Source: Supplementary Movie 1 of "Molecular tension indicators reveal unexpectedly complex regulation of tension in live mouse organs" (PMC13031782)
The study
The authors build tension sensors that need no FRET. A circularly permuted EGFP with an elastic spider-silk linker is inserted into αActinin or αCatenin, and mCherry is fused to the C-terminus. Green fluorescence is designed to fall as tension on the molecule rises, while red reports the amount of sensor. They test the sensors in cultured cells and in knock-in mice.

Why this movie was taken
It applies the αActinin sensor to lamellipodia, the actin-based structures that drive cell movement. It shows part of a live NIH3T3 mouse fibroblast expressing the sensor, imaged on a spinning-disk confocal system, with no drug treatment mentioned. There is a single panel showing the relaxation ratio (green divided by red) in false colour; the bar runs from 0 (dark blue) through green, yellow and red to 3 (white). A higher ratio means lower tension on αActinin; colour does not show protein amount. One frame per min, played at 8 frames per s; no clock is printed. Scale bar 10 µm.

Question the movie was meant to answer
How is tension on αActinin distributed in lamellipodia, and how, if at all, does it change over time?

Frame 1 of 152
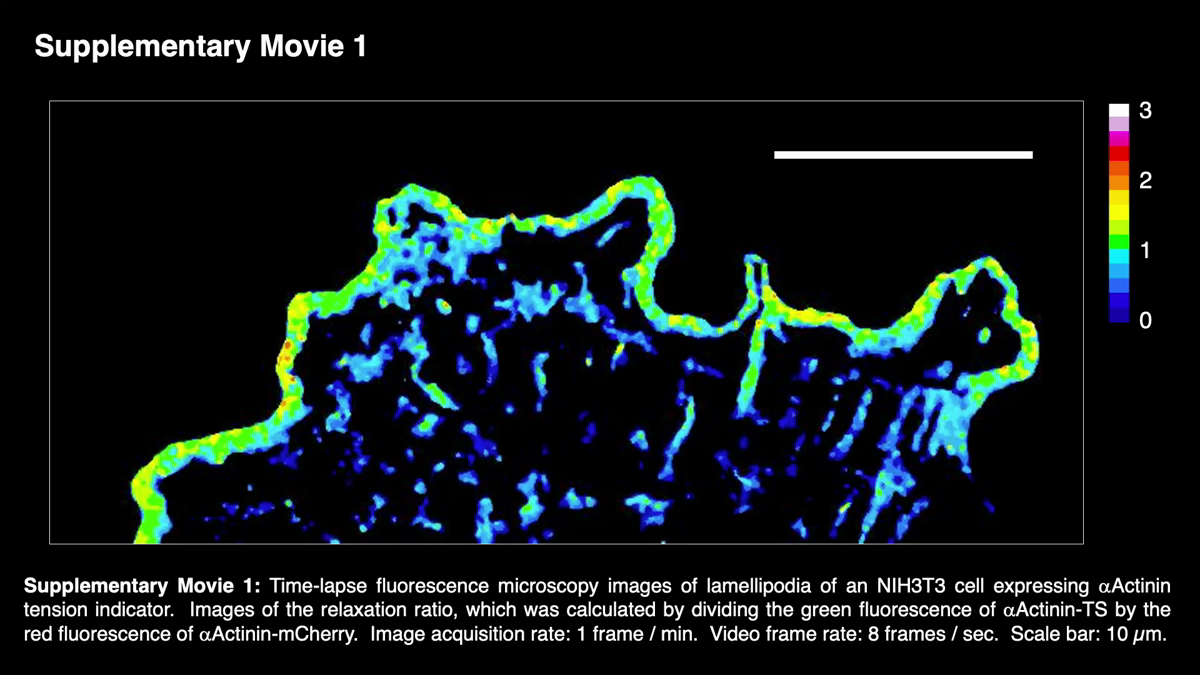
The front of this fibroblast is a thin actin sheet. In fibroblasts generally, Arp2/3-branched filaments polymerise against the membrane and push it outward, the network flows rearward, and myosin II pulls on older actin anchored at adhesions. αActinin is a dimer that crosslinks these filaments, so it can be stretched when they pull apart or slide. The sensor reports that load inversely: a high relaxation ratio means slack αActinin. The movie asks where αActinin carries load and whether that load shifts as the edge moves.

At the start, αActinin appears most relaxed along the cell margin, where a continuous band just under 1 µm wide has ratios of about 1 to 1.7, with a few spots near 2. Behind it, most patches and streaks read below 1. Interior structures as broad as the rim still average about 0.75, against 1.1 to 1.2 in the rim, which fits higher tension behind a young, pushing network, although myosin is not imaged. The smallest patches and the outer 0.1 to 0.2 µm of every structure read low wherever they lie. They also do so in the paper's filopodium movie, where the ratio is inverted, so a low value in thin or small structures is not by itself tension. Dark interior gaps are probably masked low signal.

The parallel streaks behind one lobe are probably adhesions or actin bundles. The margin is scalloped into lobes and concave stretches with one thin spike, so protrusion is probably uneven; a single frame cannot show which parts are advancing.

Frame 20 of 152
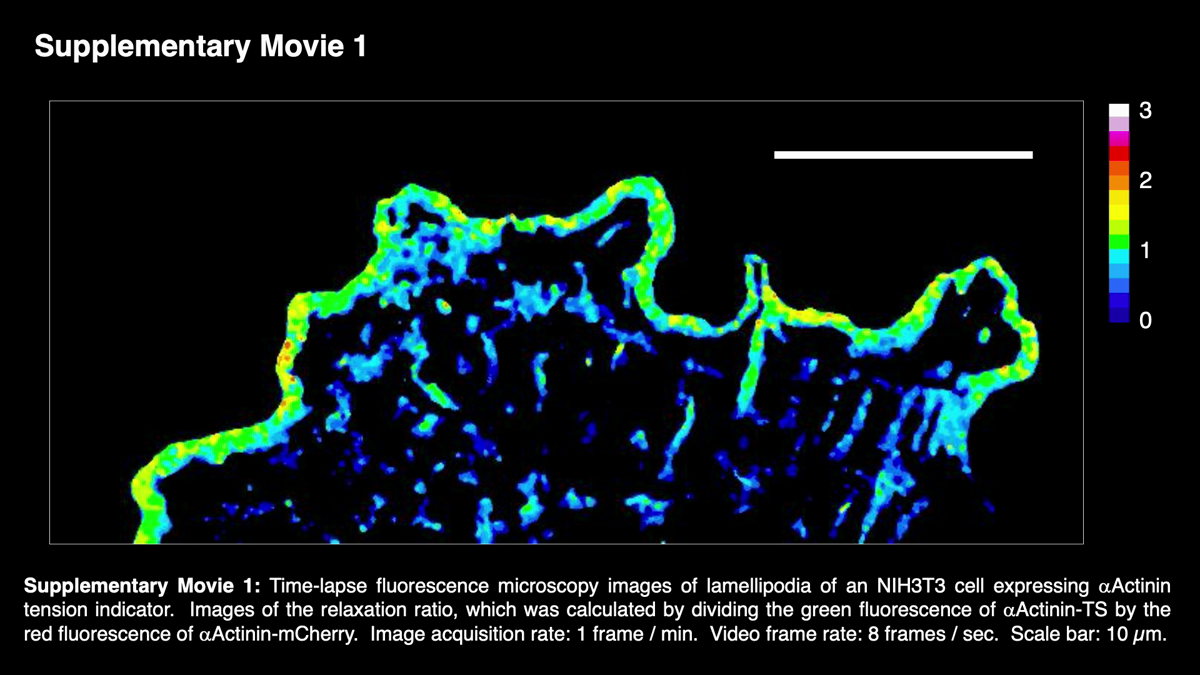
Neither the fibroblast's edge nor the tension pattern on αActinin changes over this interval. Every lobe, the thin spike and even the smallest interior patches keep the same outline and position, and the slight overall shift in shade is video compression rather than a change in load.

This is one time point held on screen, not 19 minutes of a stable cell. In spreading fibroblasts and melanoma cells, lamellipodial actin flows rearward at 0.5 to 7 µm per minute (PMC2535565). Even a stalled edge should therefore replace much of a rim this narrow, and reshuffle its ratio pattern, between images taken one minute apart.

The relaxed margin and more loaded interior thus remain a single snapshot. The interval cannot show whether that gradient persists or which lobes are protruding, and frame number does not equal elapsed minutes here.

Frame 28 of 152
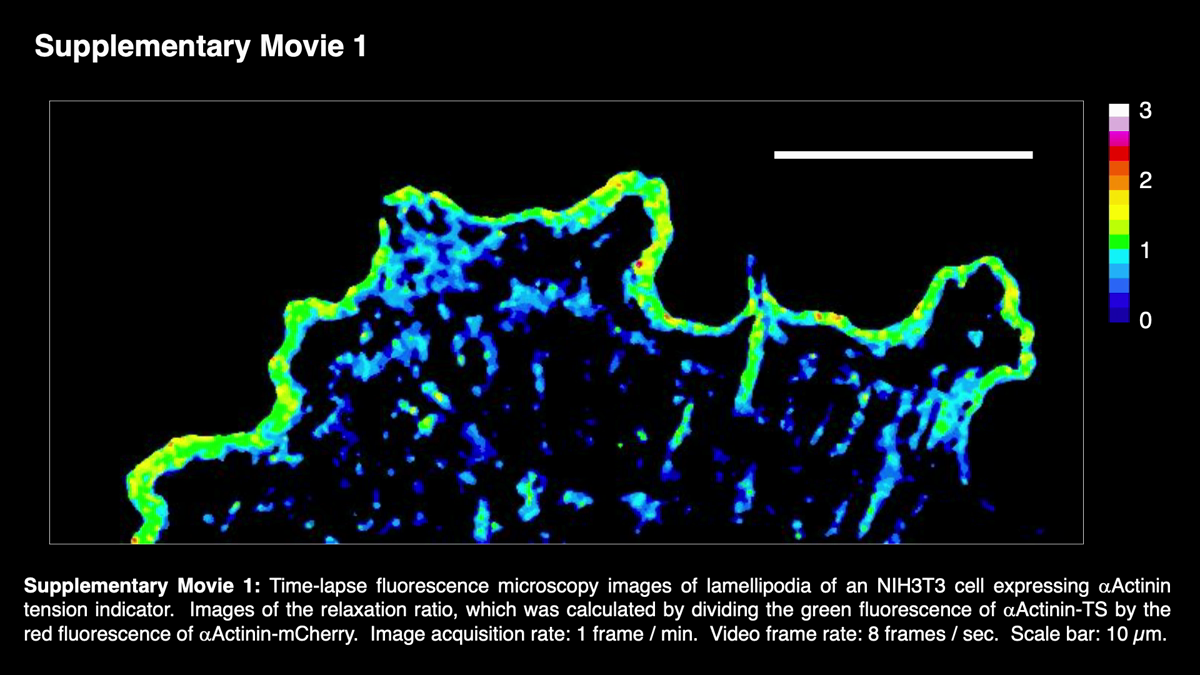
The actin at this fibroblast's edge is now visibly turning over, while αActinin stays more relaxed at the margin than behind it. The pattern changes in two discrete steps, which confirms that the first time point was held and that only about 2 min have passed.

The lower left flank bulges outward by about 0.2 to 0.3 µm, while the right lobe barely moves and the spike thins. The notch where the flank meets the left lobe slips back by about 0.4 µm, so local protrusion and retraction coexist. The rim keeps ratios of about 1 to 1.7 even as its slackest spots relocate: those near 2 on the left flank fade and another appears beside the middle lobe. This suggests that relaxation belongs to the edge zone, probably because new branched actin enters there continually, rather than to fixed αActinin patches.

Small interior patches break up or rearrange, but several bundle-like streaks stay put, consistent with anchored actin. The left lobe's meshwork rises from about 0.75 to 0.85, with a quarter of it above 1, then drops to about 0.6, which is too brief to call a tension cycle. Gaps in the rim, including one beside the middle lobe that closes within a minute, are probably thresholding, not ruptures.

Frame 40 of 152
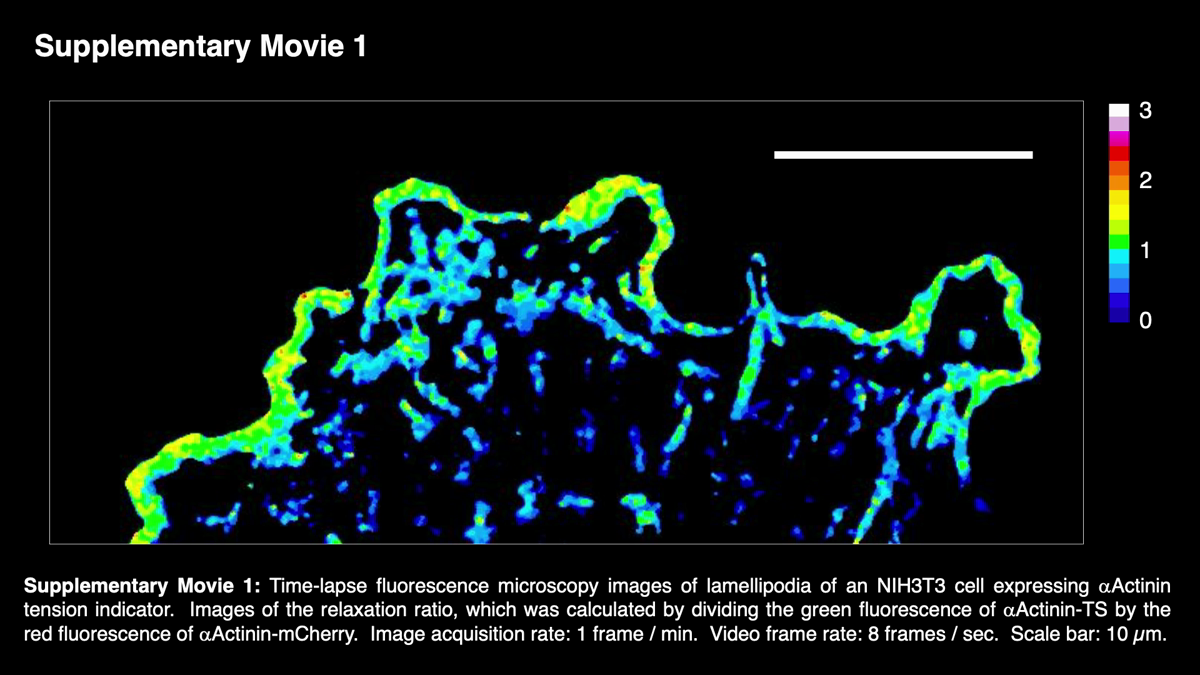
The left lobe is now protruding, and its newest actin carries the most relaxed αActinin. Its ragged rim closes into a smooth arc that advances about 0.3 µm in three pattern steps, so about 3 min. The arc rises from about 1.1 to nearly 1.4, then eases to about 1.2, while the meshwork behind stays mostly below or near 1 and separates from it. This probably reflects fresh branched actin assembling ahead of older network. The rim opens short gaps on both sides of the lobe, toward the flank and toward the middle lobe.

The middle lobe's shoulder thickens and relaxes to about 1.3, while its tip slips back by about 0.2 µm. By contrast, the concave edge between that lobe and the spike thins to about 0.35 µm and its reading falls from about 0.9 to 0.6. Rims this thin read low because much of their width is border signal, so rising load there cannot be separated from loss of actin.

αActinin in the outer part of the spike's inner bundle dips from about 1.1 to 0.8 in the last step, a change too brief to call sustained loading. Patches behind the middle lobe join into a strand, mostly below 1, resembling a transverse actin arc, in other fibroblasts a myosin-rich structure.

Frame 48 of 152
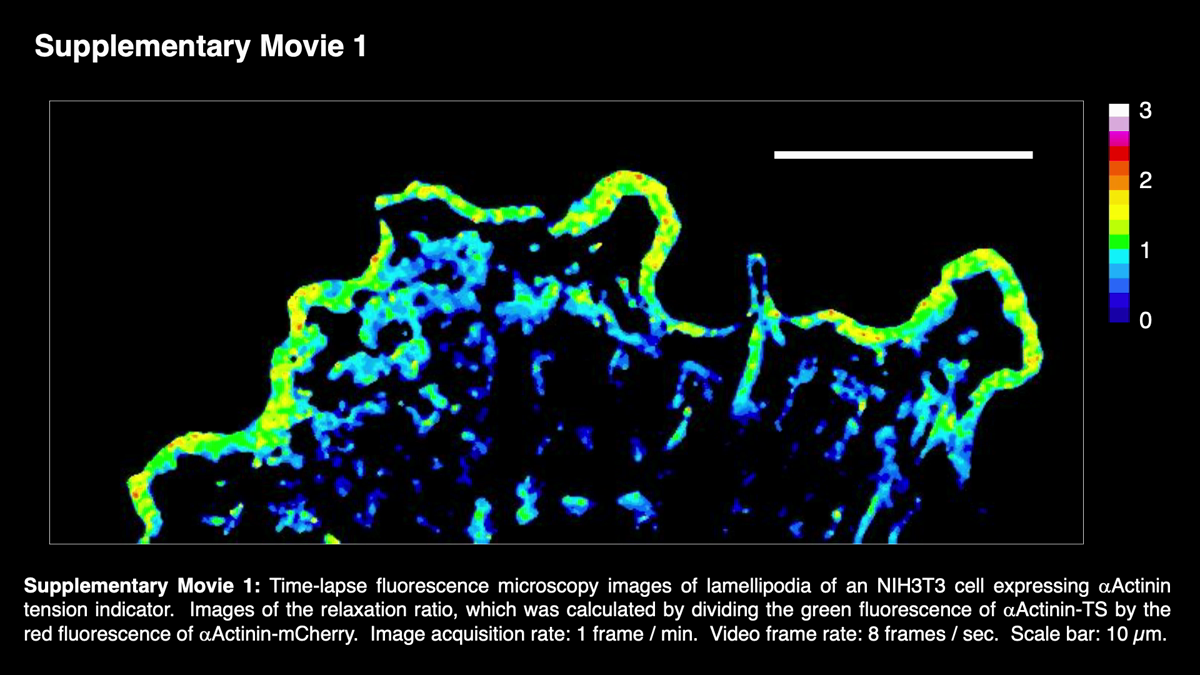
The edge relaxes more broadly while protrusion shifts from the left lobe to the right lobe. The right lobe's rim thickens and pushes out by about 0.3 µm, and its αActinin slackens from about 1.1 to 1.3, as does the neighbouring concave edge.

The left lobe's front slips back by about 0.1 µm, yet αActinin there dips to about 1 and then rises to about 1.3. Relaxation therefore need not accompany net advance; assembly balanced by rearward flow could keep fresh, slack crosslinks there. The meshwork behind withdraws further from the rim and stays mostly below 1, consistent with rearward flow, although thinning could also open this gap.

Below that lobe, the notch against the left flank fills into one continuous relaxed band and moves out by about 0.4 µm. The middle lobe advances by only about 0.2 µm, and its rim reaches 1.5 to 2 in places. Interior structures of similar width keep an average near 0.8, arguing against a simple field-wide ratio shift, though focus or thickness could contribute.

αActinin along the middle of the spike's inner bundle returns to about 1.1, so the earlier drop does not establish sustained loading.

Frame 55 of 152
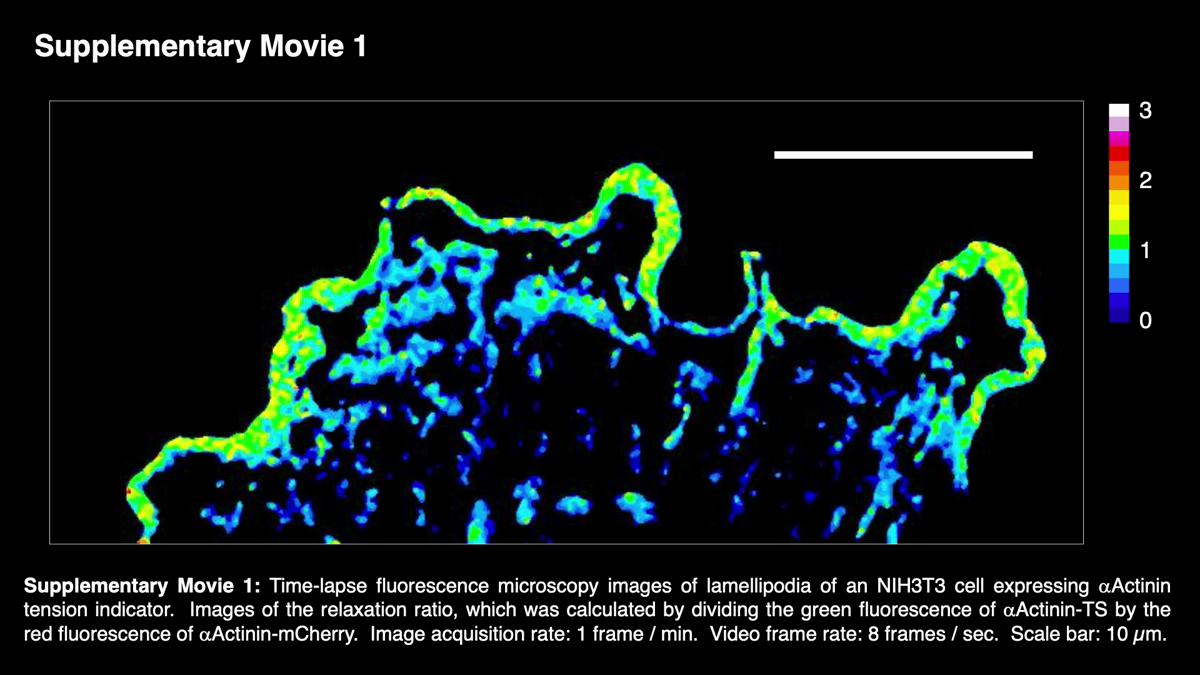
The cell is redistributing its protrusion: the left lobe slips back by about 0.2 µm and the edge joining it to the middle lobe by about 0.4 to 0.5 µm, while the middle and right lobes push out by about 0.2 to 0.35 µm. The pattern changes in two steps, so this takes about 2 min. Retraction probably means that rearward flow or contraction locally outpaces assembly.

αActinin loads mainly in the advancing lobes. The middle lobe's tip falls from about 1.3 to 1.1 and the right lobe eases slightly, while the retreating left lobe and the flank hold near 1.2. This weakens the suggested link between relaxation and local protrusion; greater membrane resistance or coupling to adhesions could load an advancing network. Interior αActinin shows no comparable drop, which argues against simple bleaching. The concave edge beside the spike stays thin, and its reading below 1 is not secure evidence of load.

The middle lobe's side and the spike have also begun to approach each other, narrowing the mouth of the bay between them by about 0.6 µm.

The strand behind the middle lobe persists as a broader arc-like band, mostly below 1, consistent with actin compacting under contraction, though myosin is not imaged.

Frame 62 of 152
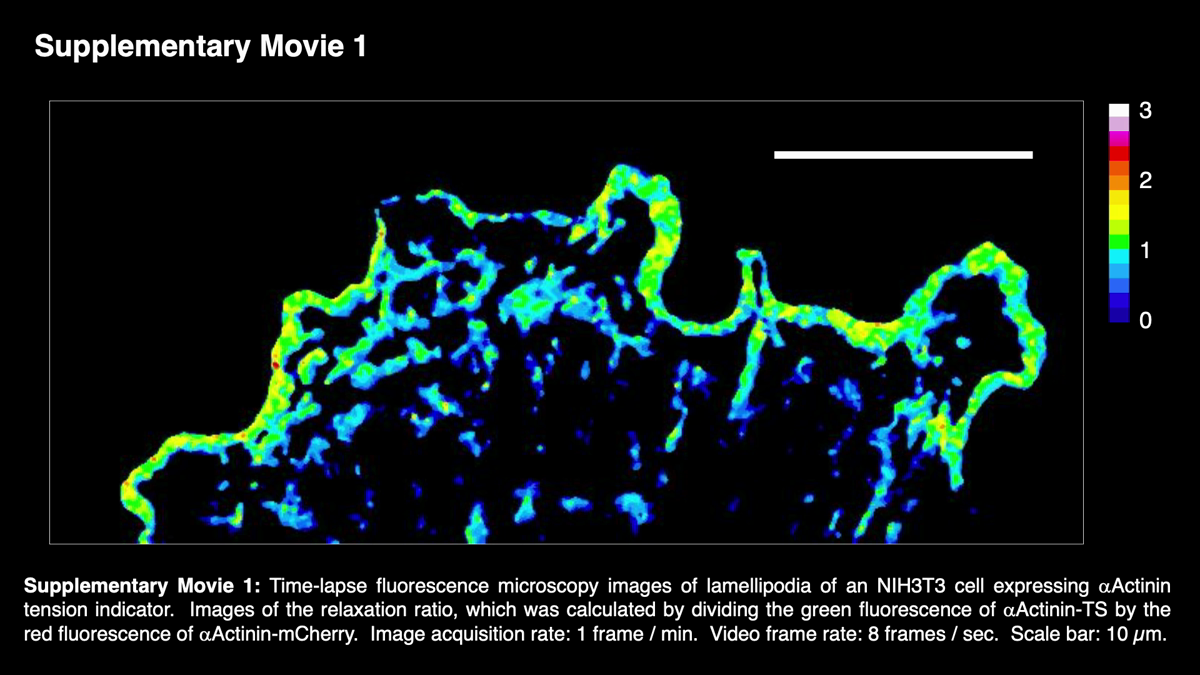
The left lobe and the edge joining it to the middle lobe are losing much of their dense, slack actin rim. The joining edge drops out over more than 1 µm, then returns about 0.2 to 0.3 µm further out as a strand only about 0.3 µm wide. The dropout is probably signal below the mask, not a membrane break. The strand reads around or below 1, but so do other rims this thin, so it shows sparse actin rather than proven load. The notch against the flank meanwhile slips back by about 0.6 µm.

The edge between middle lobe and spike does the opposite. It thickens from about 0.4 to 0.6 µm, moves out by about 0.2 to 0.3 µm, and its reading rises from about 0.75 to 1. Part of that rise comes with the added width, but both changes fit local assembly, and the bay between lobe and spike narrows by about 0.5 µm at its base.

Behind the left lobe, the meshwork thins into strands. The arc-like band breaks into a compact patch near 1 without moving clearly rearward, which weakens my contractile-arc reading. Some streaks behind the right lobe also relax towards 1 or above, so bundle loading fluctuates too, and that lobe's inner side draws in by about 0.2 µm.

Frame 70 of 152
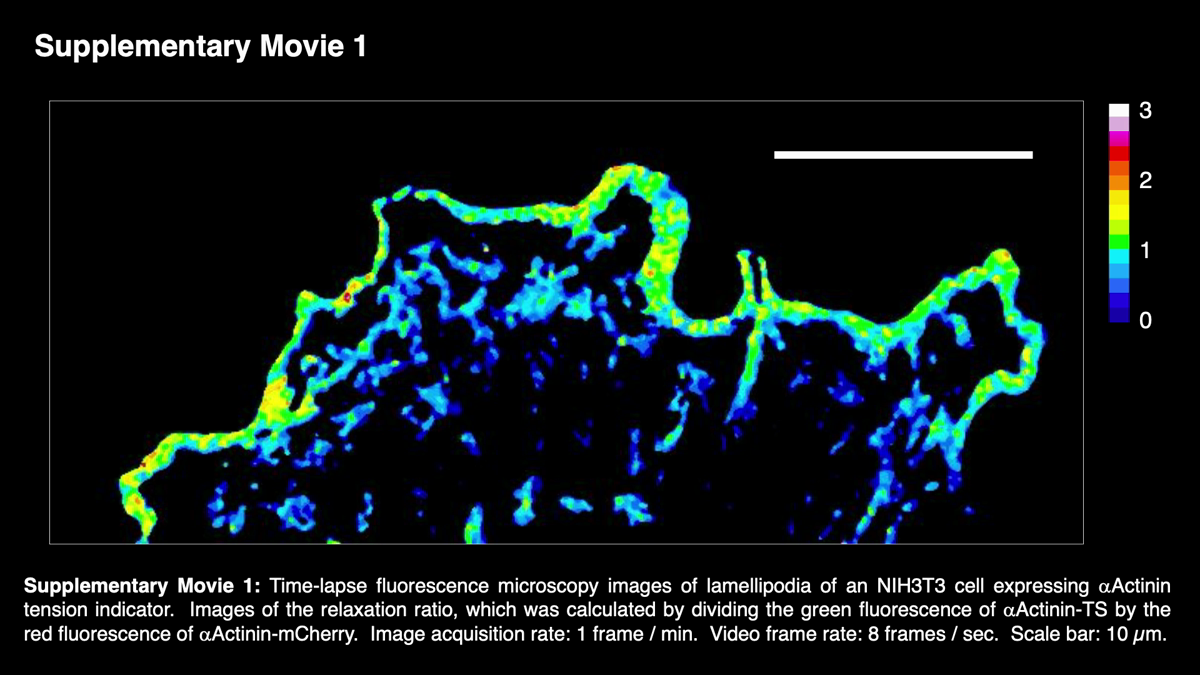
The fibroblast is rebuilding its actin rim between the left and middle lobes while it dismantles part of its left flank. In about 2 min, the thin, broken strand becomes a continuous band about 0.6 µm wide and moves out by about 0.2 to 0.4 µm. Its ratio jumps to about 1.4, with spots near 2, then settles near 1 toward the left lobe while the band stays thick. The low start may only reflect sparse signal, but the peak exceeds what rims of that width usually read, and the fall comes as the band widens. Slackness therefore does not simply track rim thickness; it may mark recent assembly, with crosslinks loading as the network couples to flow or adhesions.

The upper left flank slips back by about 0.4 to 0.5 µm and its rim thins from a broad band to a narrow one, although αActinin in the notch above reaches 2 or more in spots.

The middle lobe widens by about 0.2 µm toward the spike and stays relaxed, and the edge between them keeps filling outward. The right lobe instead narrows to a point as both sides draw in by about 0.4 µm. αActinin in its rim settles near 1 and that in the streaks behind falls from about 0.8 to 0.6, consistent with local contraction.

Meshwork behind the left lobe also falls further below 1. The rebuilt rim's opposite initial change argues against bleaching alone.

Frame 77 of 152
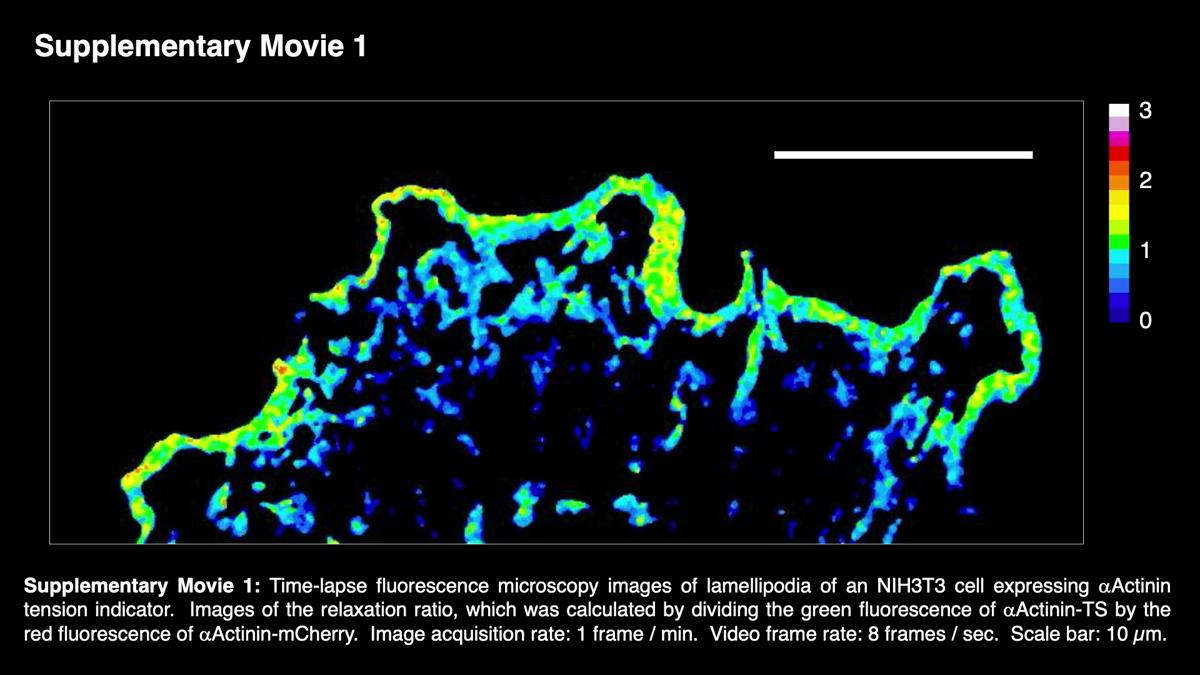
The fibroblast is rebuilding the left lobe's front while the left flank and the edge joining the left and middle lobes slip back. Over two pattern steps, about 2 min, the lobe's broken rim closes near 1, then αActinin relaxes to about 1.4 with almost no net advance. Its width stays near 0.5 µm, so this slackening is not an effect of a thickening rim. It again fits slack crosslinks in recently assembled actin, although assembly is not imaged directly.

The middle lobe's tip retreats by about 0.4 µm and the joining edge by about 0.2 to 0.3 µm. The joining rim nevertheless has an outer layer near 1 to 1.5 and an inner layer below 1 that now connects to the meshwork. Retreat therefore does not necessarily load the outermost αActinin; the bridge may be older network coupling to interior actin under tension, or actin compacting as the edge recoils.

The left flank continues inward by another 0.2 to 0.3 µm as its rim thins, and its upper part then drops out, so loss of actin there accompanies real retreat before the signal falls below the mask. The right lobe's dents fill as its sides move out again by about 0.2 to 0.4 µm, with a thin rim near 1, so its earlier inward pull was transient. Between middle lobe and spike, the edge keeps creeping outward and the bay narrows by about 0.5 µm.

